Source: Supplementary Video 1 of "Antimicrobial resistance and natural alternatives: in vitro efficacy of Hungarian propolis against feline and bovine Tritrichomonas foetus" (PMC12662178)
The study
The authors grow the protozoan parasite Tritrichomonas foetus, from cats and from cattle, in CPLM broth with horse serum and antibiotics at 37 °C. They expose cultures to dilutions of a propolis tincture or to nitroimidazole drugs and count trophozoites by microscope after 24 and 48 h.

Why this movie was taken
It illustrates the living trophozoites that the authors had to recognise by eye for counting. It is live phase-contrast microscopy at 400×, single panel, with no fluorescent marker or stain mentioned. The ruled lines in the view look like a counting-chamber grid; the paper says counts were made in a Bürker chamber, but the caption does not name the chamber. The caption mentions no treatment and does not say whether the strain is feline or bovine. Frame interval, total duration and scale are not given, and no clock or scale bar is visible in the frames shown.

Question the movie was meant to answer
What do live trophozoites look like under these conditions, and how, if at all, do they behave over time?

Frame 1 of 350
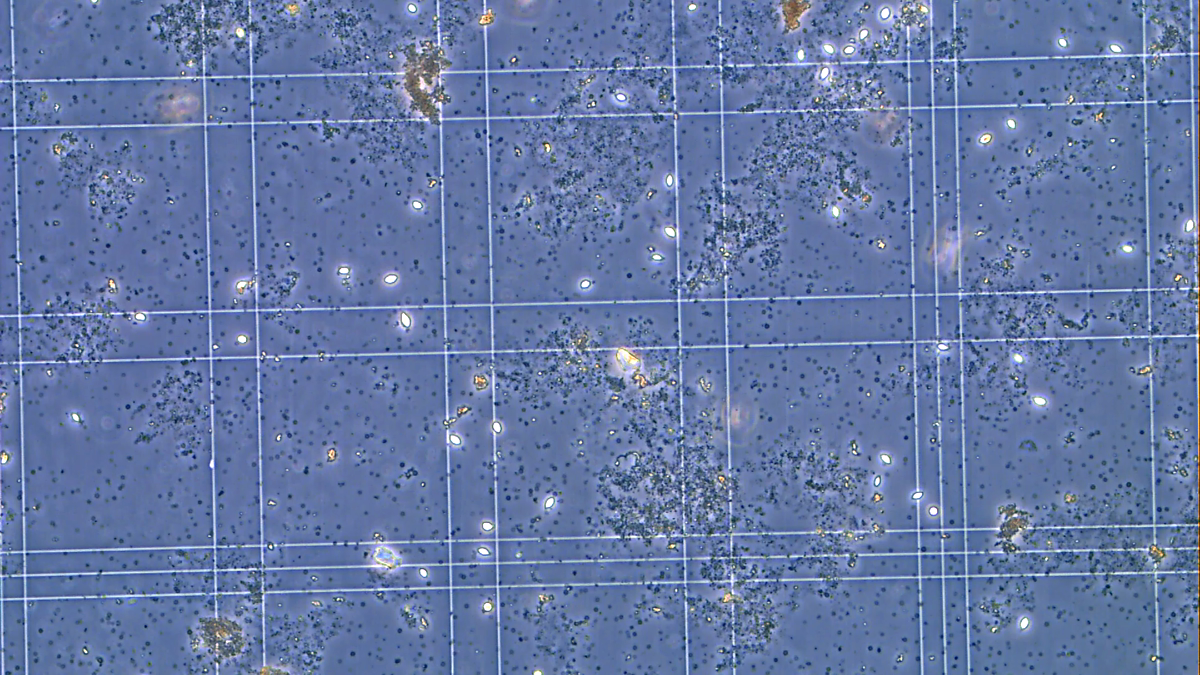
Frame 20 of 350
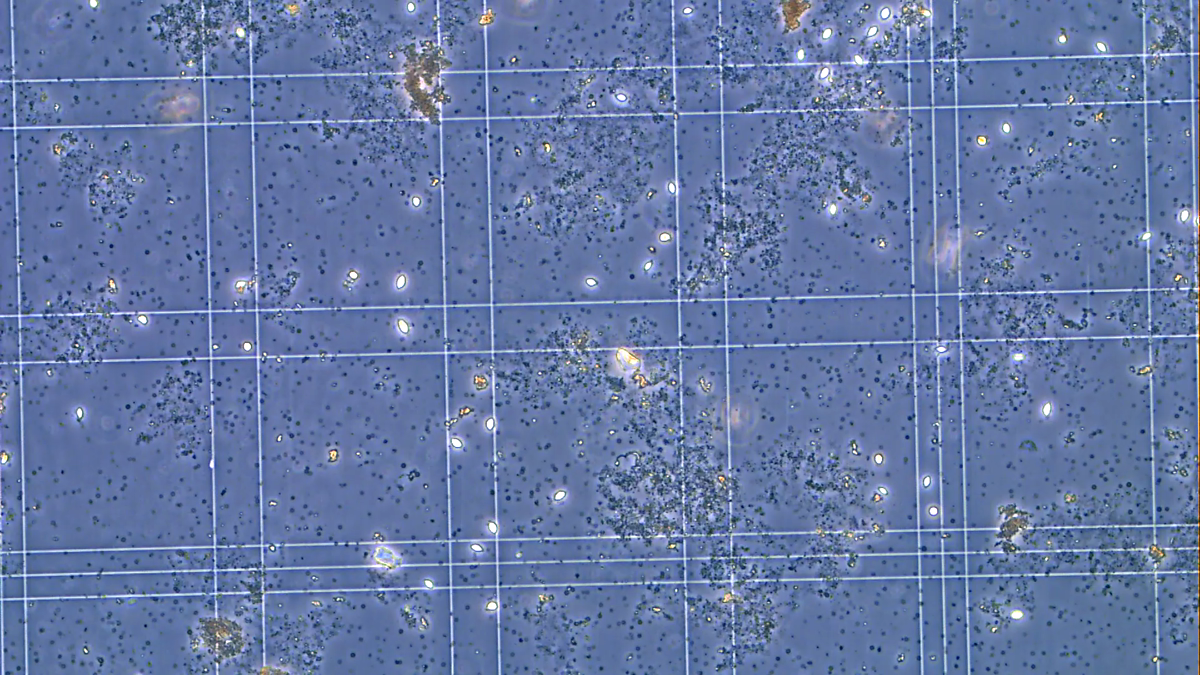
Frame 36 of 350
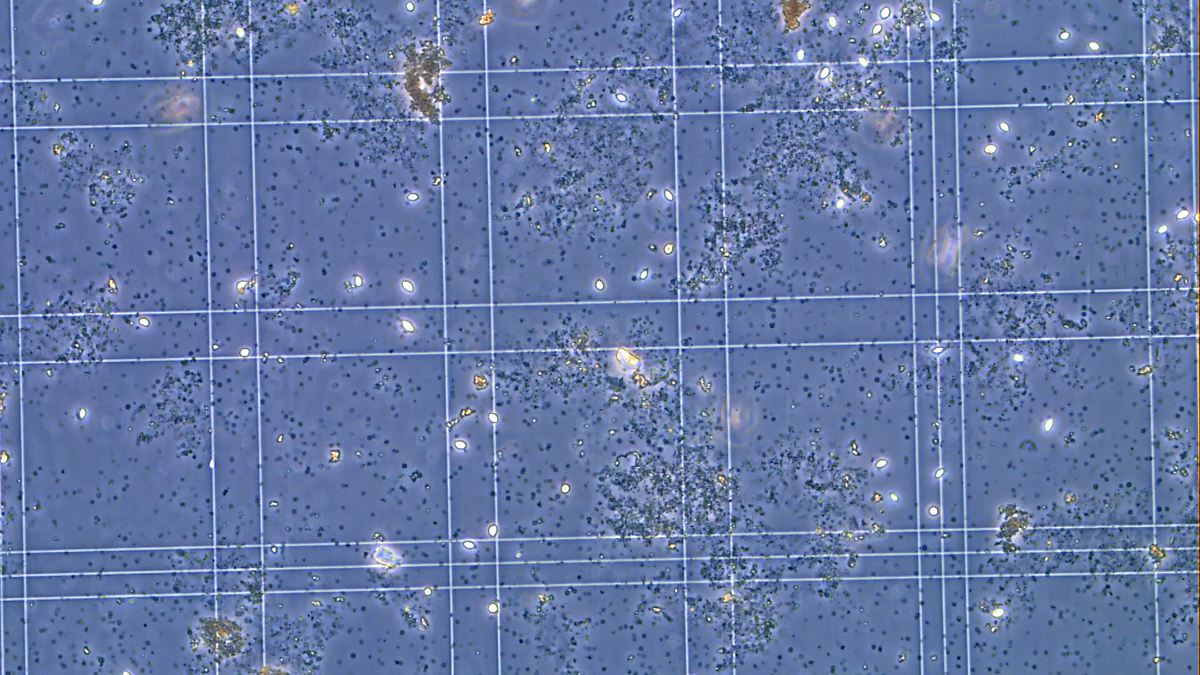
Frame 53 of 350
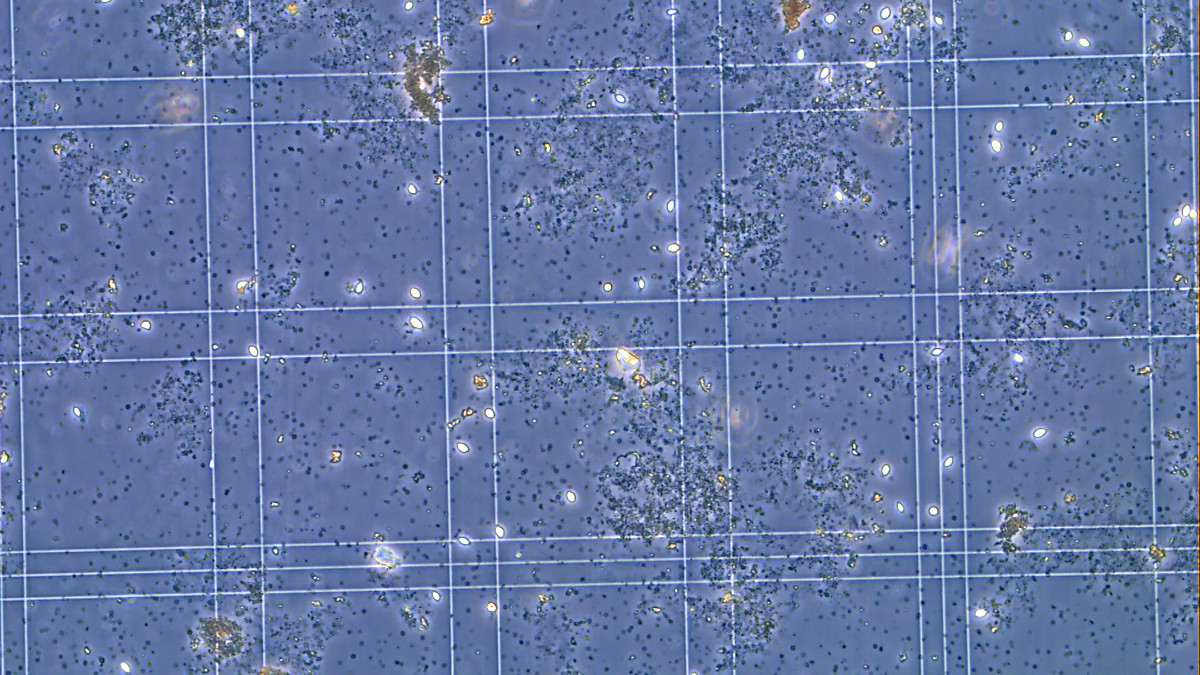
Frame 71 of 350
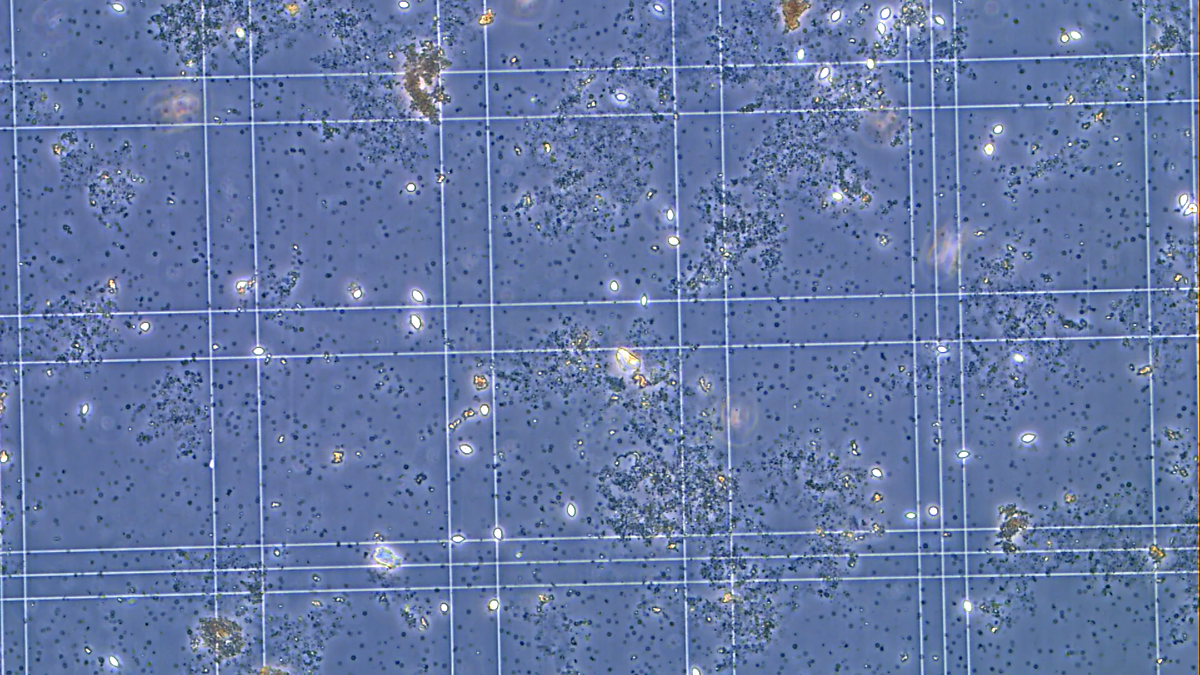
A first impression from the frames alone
Some trophozoites go nowhere because they swim in small repeated loops, about one body length wide, always the same way round. SEEN (eye tracking on the close-up sheets, error roughly 0.1 body length): the upper-right cell repeatedly goes down on its left side, across, up on its right side and back over the top. It is at a left extreme near frames 10, 70-75, 126-130 and 275, and at a low point near frames 40, 90, 150, 225 and 287. Loops therefore recur about every 45-75 frames, counter-clockwise as displayed, on top of a slow rightward shift. The spindle near the lower-left debris shows similar, less clean swings, with left extremes near frames 20, 70, 145 and 198. The notes described these cells as rocking with modest, irregular progress. KNOWN: flagellates that roll while their thrust is off-axis swim helices, or circles near a wall. INFERENCE: the apparently random jitter may be a regular helical or circling gait, with a cycle set by body rotation. Phases when the body looks small, round and dark-centred may be the part of a helix that tips toward the viewer.

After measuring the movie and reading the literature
A few Tritrichomonas cells swim in small loops
In this one movie about 10 of 44 tracked parasites kept curving one way more than chance predicts, some left and some right, and a few drew small repeated loops, but most cells showed no such habit that we could detect.

Two tests the mechanism needs could not be run: depth-resolved tracking, and timing in seconds, since the movie has no frame rate. Two that were run came out against it: a clock, and a fixed link between loop position and body outline.

What is seen is real. The named cell turns counter-clockwise in 32 of 35 ten-frame blocks, makes 4.6 turns after drift removal and draws four loops, all counter-clockwise, mostly smaller than a body length. The second named cell draws three, all counter-clockwise. Between about frames 176 and 245 the first cell goes back and forth instead. Its slow rightward shift is mostly fluid drift: subtracting granule motion cuts net displacement from 44 to 13 px. Fluid rotation, compression and tracker noise are too small to make the loops.

Random walkers also loop sometimes, so I tested all 44 usable tracks. Ten turn one way more than fitted random walkers, six left and four right; the calibrated false rate would give about 1.4. A different spectral test flags seven and recovers all planted loops. Only four cells pass both. Five pass Bonferroni, but for three of these the simulated walkers turn too little, leaving one well-matched left-turner and one right-turner.

Turning in the first half of a track predicts the second (rho 0.53, p 0.006, 25 tracks). That result rests on a few cells: without the four clearest loopers it is rho 0.22, p 0.37. Thirty-four of 44 tracks look random. The claim is therefore about a minority of cells in one movie, not the species.

Direction differs between cells, so 'always the same way round' holds within a looping cell only. Mean turning over all tracks does not differ from zero.

The mechanism is mostly untested. The named cell's body points along its path, as in a steering swimmer. But repeats fall near 30, 60 or 139 frames and in three of five loopers are no stronger than biased turning gives. Outline follows loop position in at most two of eight cells, and body-axis turning does not persist. Helix, flat circle and wall-induced circle remain open.

The source paper says 'jerky' and 'tumbling'; Figures 5-8 and the supplement show only counts. The nearest opened paper, on Leishmania, found individually left- or right-handed tracks with no population bias. Lenaghan 2014 on T. foetus could not be opened. This is a modest, probably real case of familiar chiral swimming. Tracking in depth at a known frame rate would decide whether turning sense follows the wall or the cell.

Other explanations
1. Circling induced by a chamber wall, sense set by which wall: about 20%, untested (no z). Both senses (6 CCW, 4 CW) fit it as well as intrinsic bias.
2. Unbiased persistent walk, loops picked by eye: about 10% for the clear loopers. For: 34 of 44 tracks fit it and persistence vanishes without the four clearest cells. Against: 10 of 44 where the calibrated false rate gives about 1.4.
3. Fluid vortex or shear: under 2%. In-plane granule vorticity 0.00003 rad/frame against about 0.08 in the named cell (4.57 turns in 350 frames). Drift does explain most net progress.
4. Compression or tracking jitter: under 2%.
5. Tethering or neighbour interaction: about 3% for the named cell, which moves in open fluid along its body axis; likelier for (619,97), whose track jumps.

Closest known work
PMC8238501 (opened), Leishmania in 3D: slow promastigotes swim meandering helices; single tracks are left- or right-handed, never seen to switch, with no population chirality. Same: lasting turning sense per cell, no shared sense. Differs: other organism, true 3D handedness, hundreds of tracks. Left as new: only that a minority (10 of 44) of T. foetus tracks in one 2D movie show such a bias.

Lenaghan et al. 2014, J R Soc Interface, on T. foetus propulsion (PMC3928946): most relevant, not available; it may already report this.

PMC8630684 (opened): trichomonad flagella; cites Lenaghan for several beating motions likened to 'run and tumble'. No circling passage returned.

PMC7617974 (abstract only), Chlamydomonas rolling and helical swimming: mechanism lead.

PMC4438609 (abstract only), E. coli circles near surfaces with surface-dependent sense: supports the wall rival.

PMC12428144, PMC12041511 (opened at keywords): no swimming paths found.

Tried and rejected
- One shared sense across cells: not found. Mean net turning not different from zero (Wilcoxon p 0.93, 44 tracks); 6 CCW and 4 CW.
- Population-wide persistence: not shown once the four clearest loopers are left out (rho 0.22, p 0.37).
- Regular clock: not shown (3 of 5 loopers within the biased-walk null; 3 of 44 by spectral peak).
- Outline locked to loop position: 2 of 8 and 1 of 8 cells.
- Body-axis turning as independent evidence: not persistent.
- Loop senses in a check: calculation error, replaced by a check.
- 15-frame compression rhythm as source of 30- and 60-frame cycles: rejected.
- My first report said no cell passed Bonferroni; with 3000 simulations 5 of 44 do, only 2 with well-matched walkers.

